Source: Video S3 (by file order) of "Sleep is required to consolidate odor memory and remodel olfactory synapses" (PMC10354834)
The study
The authors train adult C. elegans in three 80-min cycles with the odor butanone or with control buffer, separated by feeding. They then test how the animals behave afterwards, whether post-training quiescence matters for odor memory, and what happens at synapses between identified neurons.

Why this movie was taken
The paper films worms in a WorMotel, a PDMS chip with one animal per agar-filled well, to score movement and quiescence. The frames show a 48-well chip (8 columns by 6 rows) in grayscale, without fluorescent markers or labels. The paper's videos cover animals on food after training, animals removed from food, and mechanically disturbed animals (elsewhere: plates of bacterial slurry shaken 1 min in every 15). File order points to the disturbance video, but this is unsure, and which wells hold naive, buffer- or butanone-trained worms is not given. WorMotel recordings were taken at one image per 3 s; the movie's time span and scale are not stated.

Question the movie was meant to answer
How much does each worm move or stay still over the recording, and does this differ between wells or over time?

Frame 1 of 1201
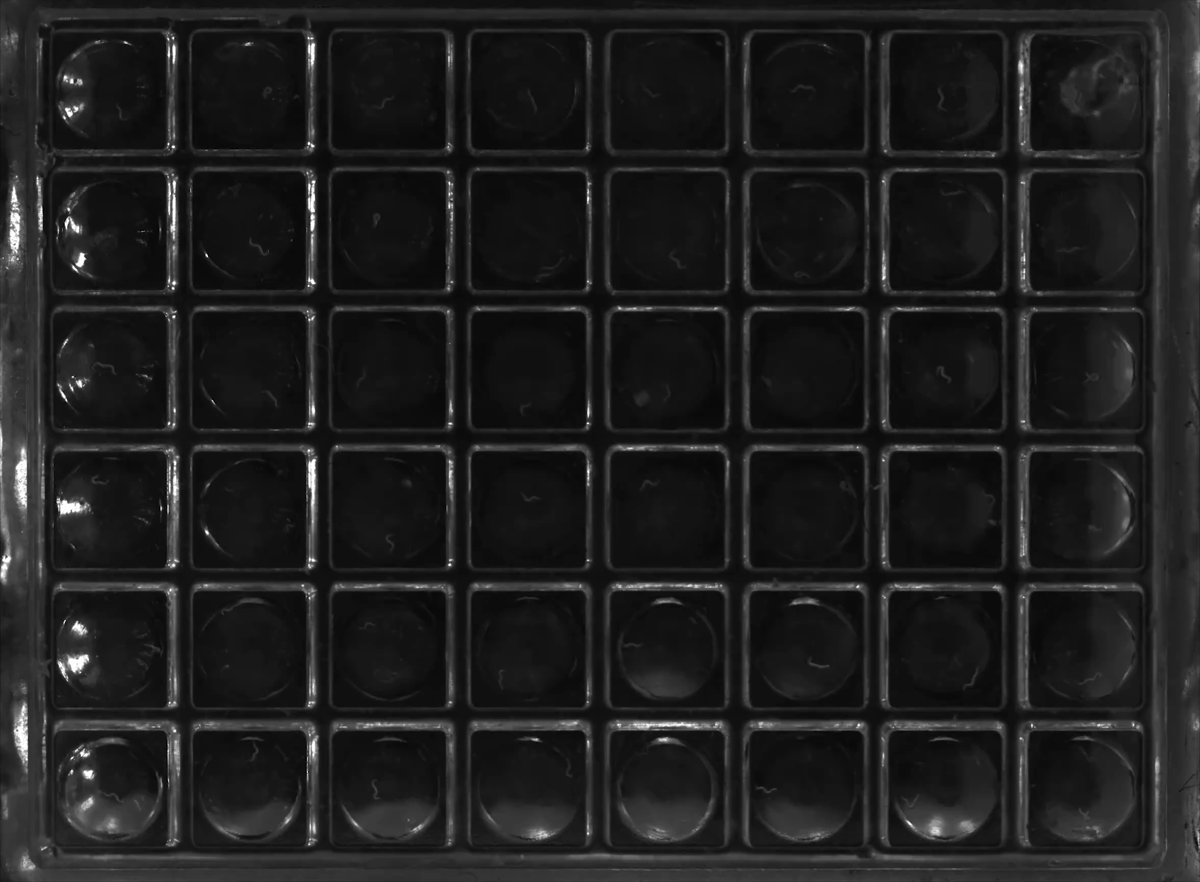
Each agar-filled well houses one adult C. elegans, so every animal's behaviour can be followed without contact from neighbours. A worm crawls by passing bends along its body: cholinergic motor neurons contract body-wall muscle on one side while GABAergic neurons relax the opposite side. From other work, sleep in this animal is a reversible quiescence in which sleep-promoting neurons such as RIS and ALA release neuropeptides that suppress locomotion and feeding. Butanone is sensed by the AWC olfactory neurons, and the study asks whether quiescence after training lets the odor memory, and the synapses of that circuit, stabilize. The recording probes how much each worm moves or rests. A companion movie of many worms on an open plate looks a better match to the shaken-plate protocol, so this chip probably tests food removal rather than disturbance, though nothing in the frames labels it.

At the start, many wells show a single slender worm, often held in S-shaped or hooked bends, as in the lower-left wells, so body-wall muscle is holding a bent posture. Bends suit crawling, but a paused worm can hold them too, so one frame cannot separate awake from quiescent animals. Worms lie both centrally and near the agar margin. In some wells, including the top corner one with clumped material, no worm can be identified confidently.

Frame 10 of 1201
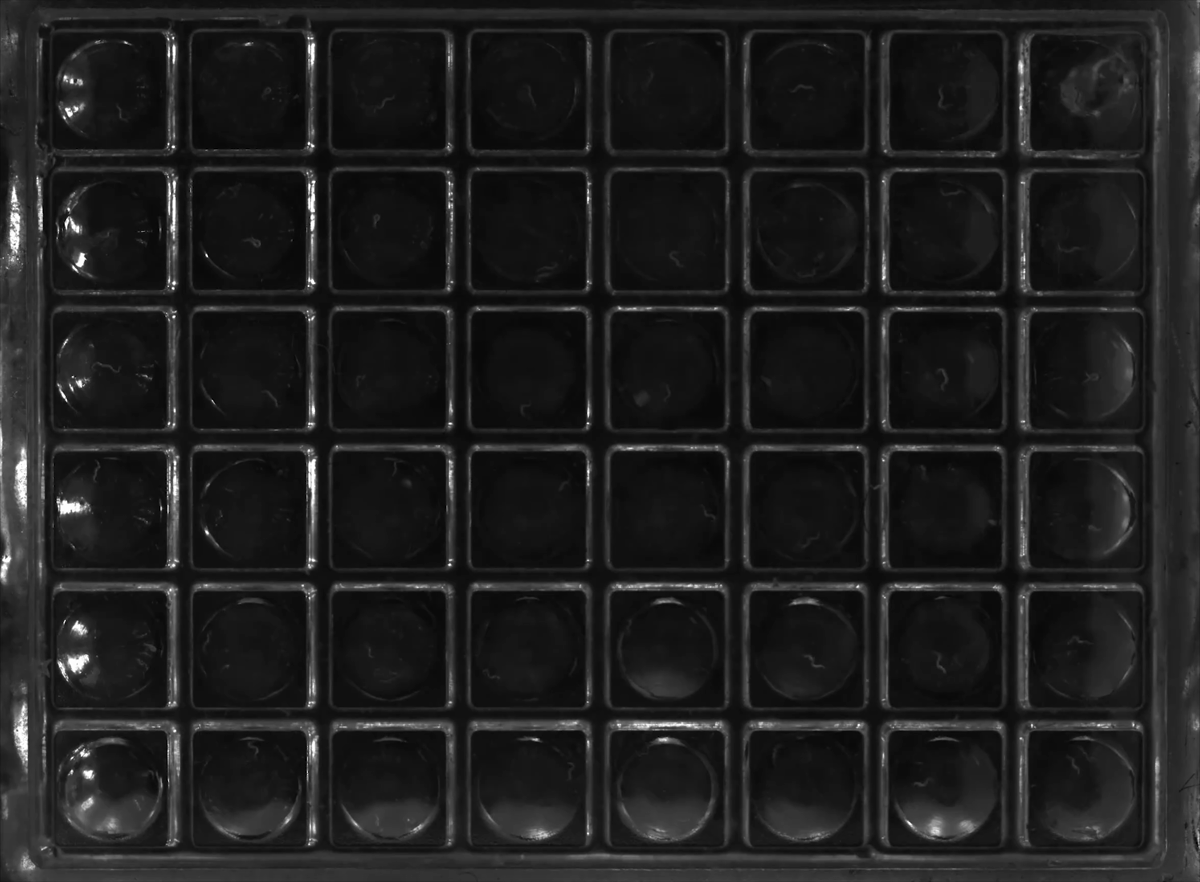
The worms are already in different locomotor states, and the states follow the chip: nearly every worm that relocates is in the lower three rows, while upper-row worms stay almost in place. In the fifth row, the worm in the second well from the right leaves the lower margin and reaches mid-well. Its upper-left neighbour follows the agar edge downward, and others, including two in the bottom row, also relocate by more than a body length. Their bends change as they go, so waves of motor-neuron-driven muscle contraction are propelling them, and these animals are awake.

The fifth-row worm in the third well from the right changes from a hooked to an S-shaped posture with little displacement, which fits local dwelling or a brief pause. In the top row, the worm in that same column keeps nearly the same place and posture. That could be quiescence, but the interval is too short to tell it from a pause. In other work on food, serotonin stabilizes dwelling and PDF neuropeptides stabilize roaming (PMC8660023). A difference by block of rows suggests that the animals entered the recording in different conditions, such as food or training. Nothing points to a shared mechanical stimulus.

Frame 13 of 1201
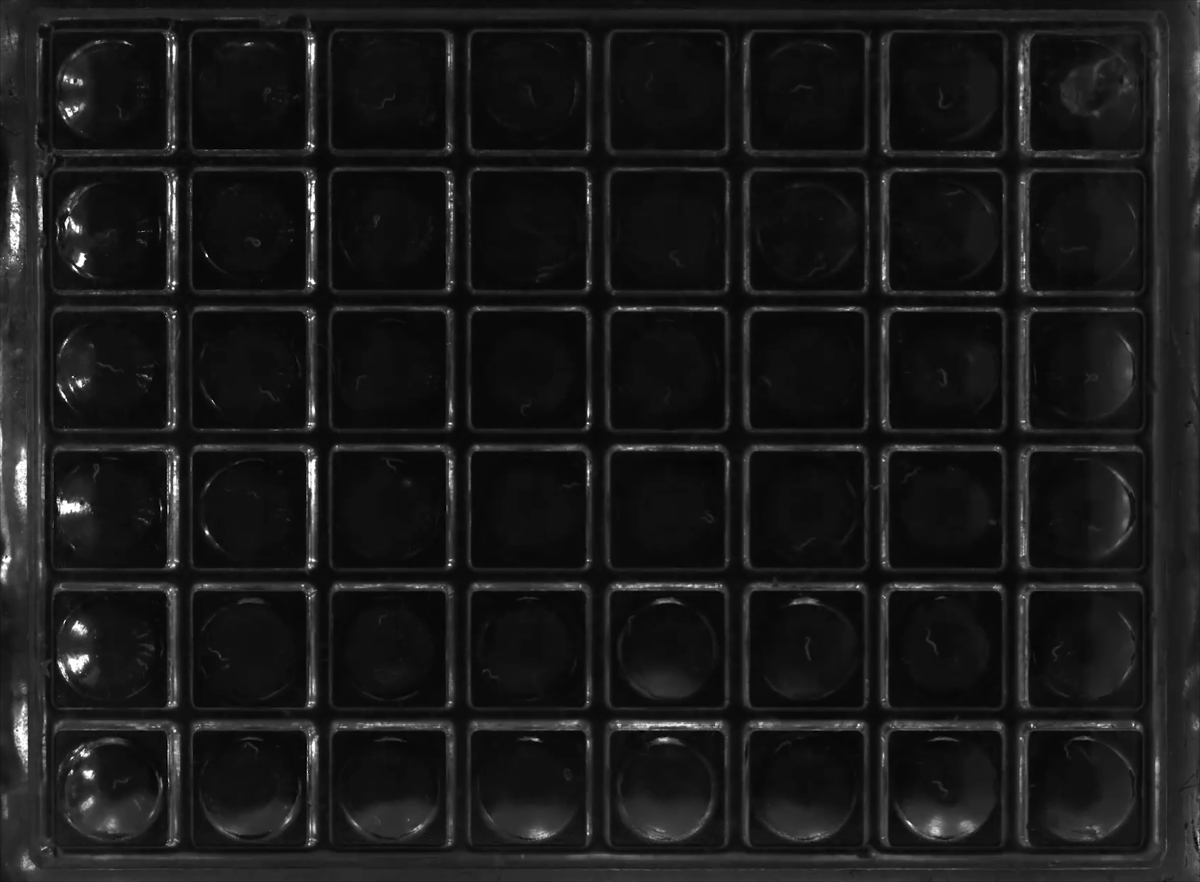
The lower-row worms keep travelling and the upper-row worms keep to their places, each on its own schedule, as expected if a shared condition sets the state while each animal's command interneurons time its movements. In the fourth row, the worm in the second well from the left leaves the left side and reaches the upper middle, and the bottom-left worm moves inward from the right side. Both travel about a body length or more in three frames. Taking the standard 4.5-mm well spacing (PMC5484621) and 3 s per frame, lower-row worms typically shift about 0.7 mm in three frames, ordinary crawling rather than an escape burst. Most upper-row worms shift less than a tenth of that.

The fifth-row worm in the third well from the right straightens from its S shape with little net travel, so it is awake, probably dwelling or turning. The top-row worm in that column still holds almost the same place and posture; this could be early quiescence or a long pause. The scene dims abruptly by about a sixth just before this frame, a lighting change and not a worm response; worms neither start nor stop together with it.

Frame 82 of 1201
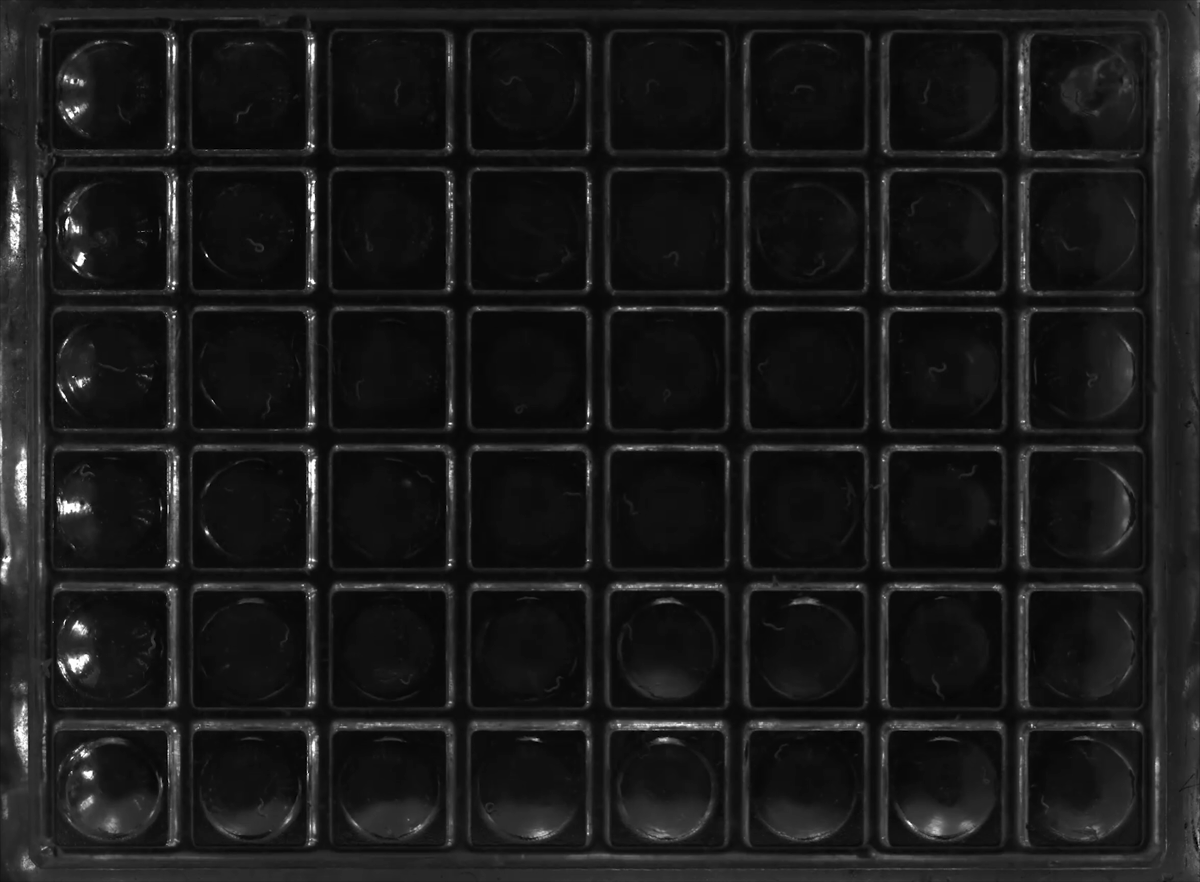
The split between roaming lower-row and nearly stationary upper-row worms holds for minutes, so each animal's arousal circuits keep one state for many frames. In the fifth row, the second worm from the left keeps crossing and circling its well, left to right, back to the lower left, then over the top to the right side, so sustained forward locomotion is active. The formerly local worm in that row, third well from the right, has travelled to the upper-left margin, confirming that it was awake. Lower-row worms still turn often and cross mid-well, so their net progress is only about 0.06 mm/s if frames are 3 s apart.

The top-row worm in that column is again in the same place with a similar bend, and the third-row worm in the third well from the left also barely changes. At 3 s per frame this is about 3.5 min, making quiescence more likely, though small head or feeding movements cannot be excluded. The third-row worm in the second well shifts only slightly, and the leftmost fourth-row worm changes posture locally, so low displacement alone is not sleep.

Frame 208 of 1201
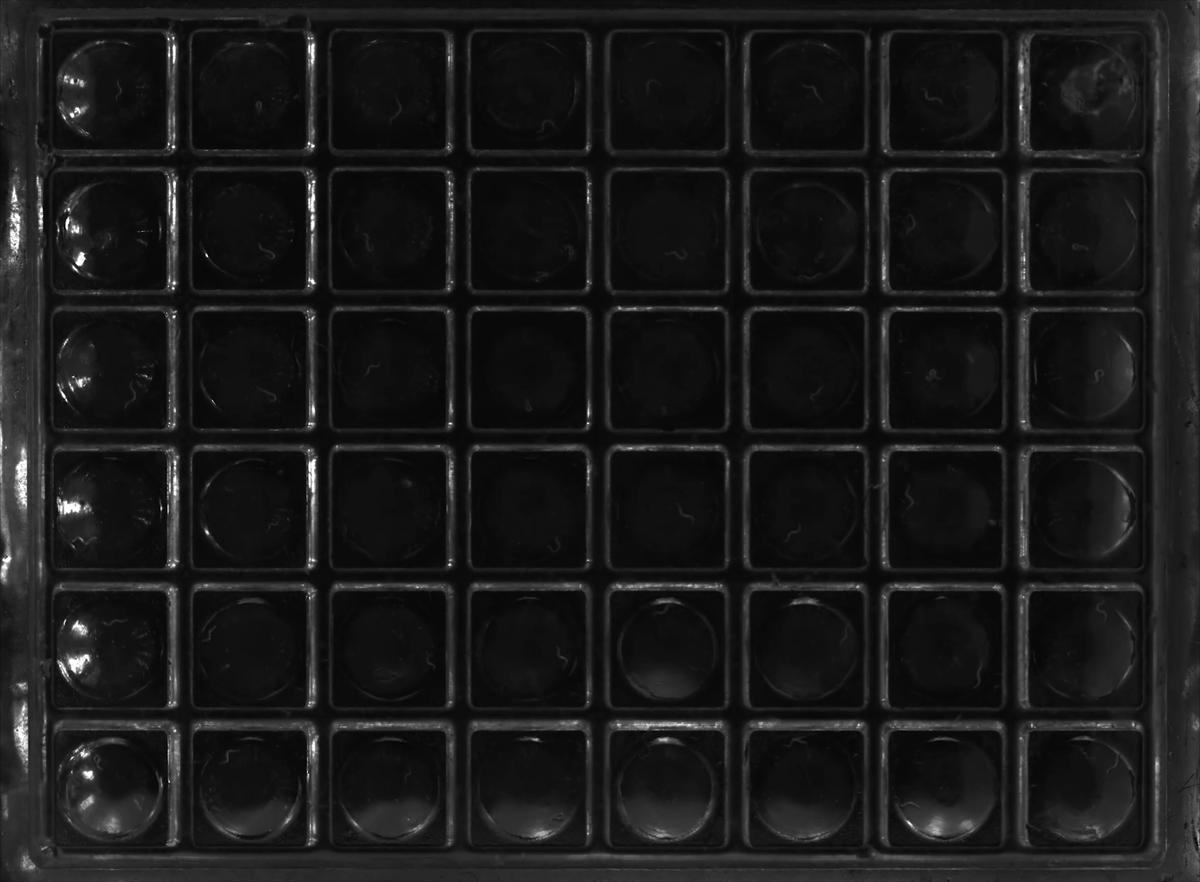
In the upper rows, dwelling now includes stillness lasting minutes, which makes sleep-like quiescence a real possibility. The fifth top-row worm keeps nearly the same hook in one place from about frame 58, roughly 7.5 min at 3 s per frame, and the third worm of the second row holds a narrow hook from about frame 97. Only a response to touch could separate sleep from inactivity. The top-row worm in the third well from the right, which had looked quiescent, tightens its bend and opens into a broad S, so it is awake for part of this interval.

Upper-row worms can also leave and settle. In the third row, the sixth worm crosses the top of its well and comes to the lower right, and the leftmost worm travels to the right side, then holds almost the same bend, a probable roaming-to-dwelling switch. These trips are slow compared with roaming below, where the leftmost fourth-row worm and the second fifth-row worm keep crossing their wells, so their locomotor drive persists. No shared arousal or shared stop is evident.

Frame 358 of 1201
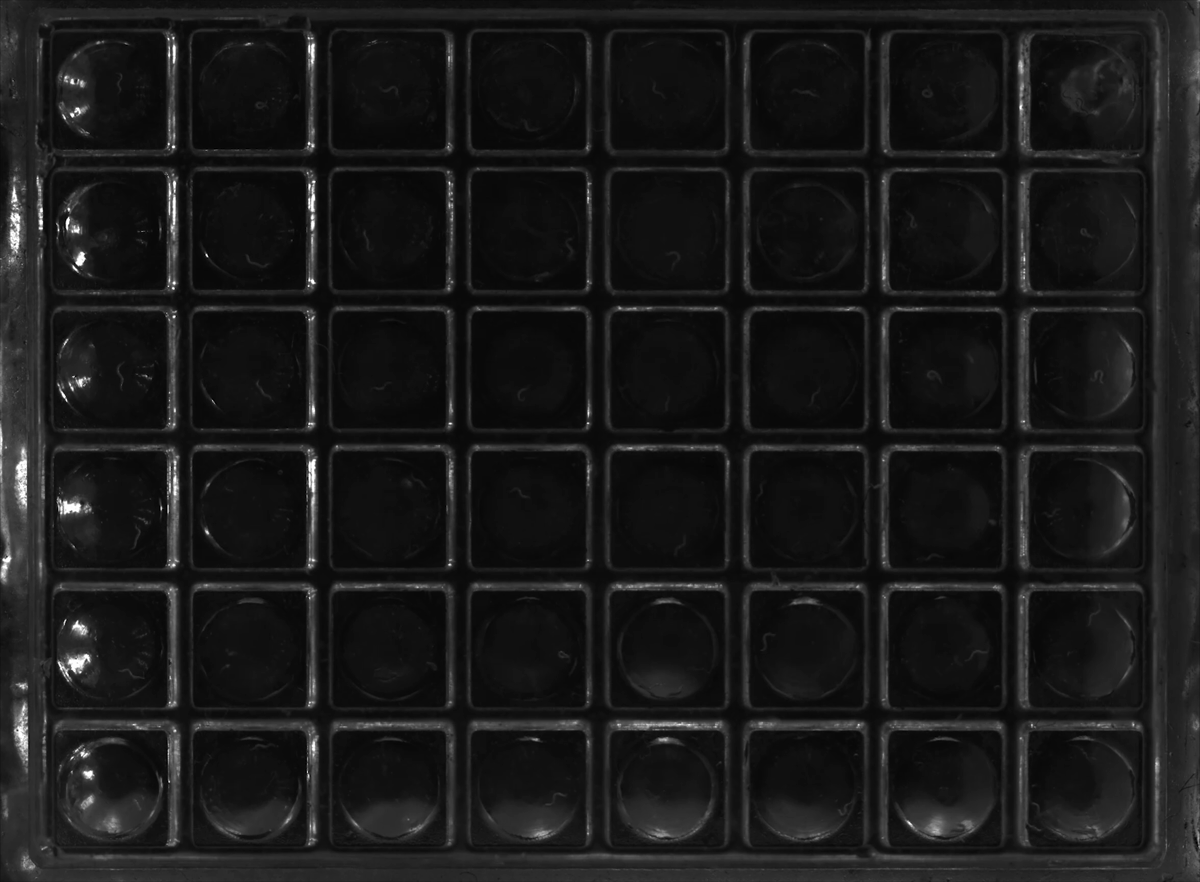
Locomotor state still follows the layout of the chip, as it has from the start: identifiable worms in the upper three rows dwell, while nearly all in the lower three roam. In the fifth row, the worm in the second well from the right circuits its agar repeatedly, as sustained forward drive would produce, and its left neighbour and the two worms above them also travel widely. The roamers now make about 0.11 mm/s of net progress, against 0.06 at first, and spend most of their time at the agar margin, so they turn back less or crawl faster. That fits search after food loss, though the group assignments are unknown.

The dwellers range from active to still. The third-row worm in the second well from the right stays put but alternates between coiled and more open bends, so its muscles remain active. The fifth top-row worm ends its long still bout by coiling and shifting, showing that the bout was reversible. By contrast, the sixth third-row worm holds one S shape from about frame 232, and the third worm of the second row moves only slightly until about frame 349. Both are strong quiescence candidates. No abrupt chip-wide arousal is evident.

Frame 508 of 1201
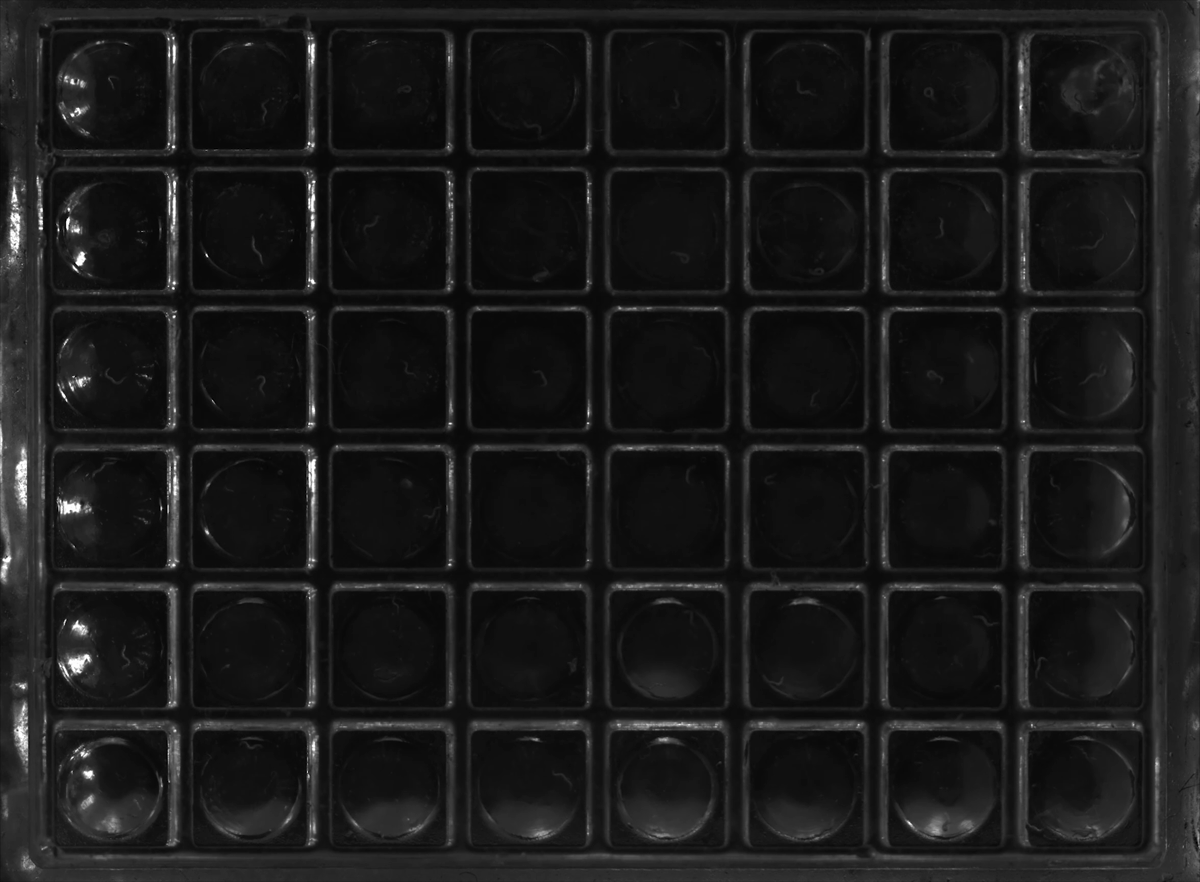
The split between dwelling and roaming persists, so each state outlasts a single bout of movement. Several upper-row worms spend much of this interval nearly still. The sixth third-row worm keeps its S shape throughout, for about 14 min since it settled if frames are 3 s apart, and the seventh keeps a compact loop from about frame 418. The second top-row worm sits in a tight loop that hardly changes until about frame 505. These are the best quiescence candidates, although compression may hide small movements of faint worms.

Other dwellers are awake. The rightmost second-row worm opens from a coil, the fifth top-row worm shifts a short way into a new S, and the seventh top-row worm opens its loop into a hook and closes it again in place. In the lower rows, the seventh fifth-row worm keeps circling near its agar margin, and the worm above it and the fifth worm of each of those rows also range widely, showing sustained command for crawling. The fourth bottom-row worm has stopped beside the margin since about frame 475, so roamers can pause too. No chip-wide arousal is evident.

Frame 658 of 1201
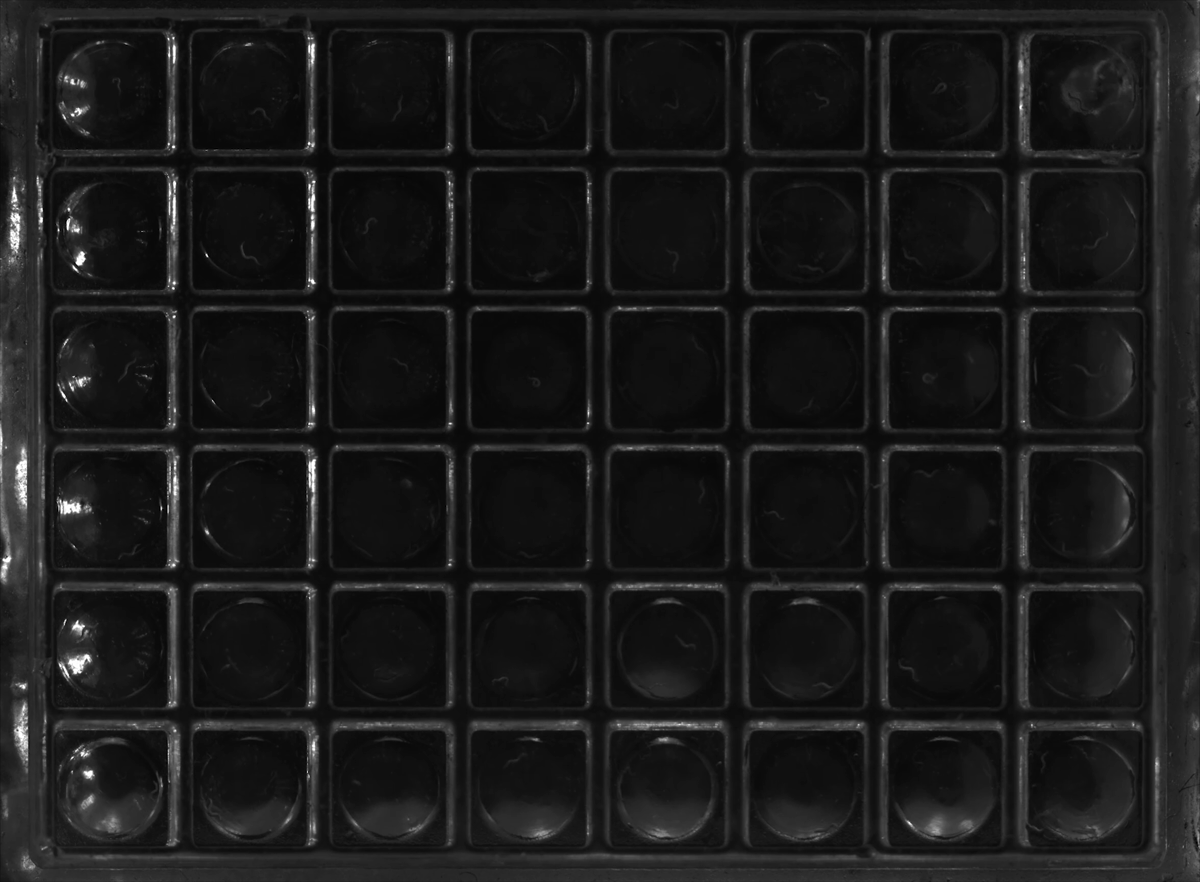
The two behavioural states persist, and some dwelling worms are clearly active within theirs. The second worm of the second row bends into a nearly closed loop and then reopens into shifting S shapes in much the same area. This suggests deep turns and reorientation, which in other work involve head and neck motor neurons such as SMD and RIV, although the turn itself is not resolved. The worm below it makes a short excursion toward the lower left and returns, so dwelling includes brief crawls. The seventh third-row worm keeps its compact loop until about frame 562 and then re-bends, so its long stillness was reversible.

In the lower rows, sustained crawling continues. The leftmost fourth-row worm moves from top to bottom, back up and down again, while the seventh fifth-row worm goes round its well repeatedly. The fourth bottom-row worm, still beside its margin until about frame 559, or over 4 min in all at 3 s per frame, crawls off again. Its rest was therefore a reversible pause, possibly quiescence. The seventh top-row worm has shifted and partly opened its loop. No synchronous arousal is evident.

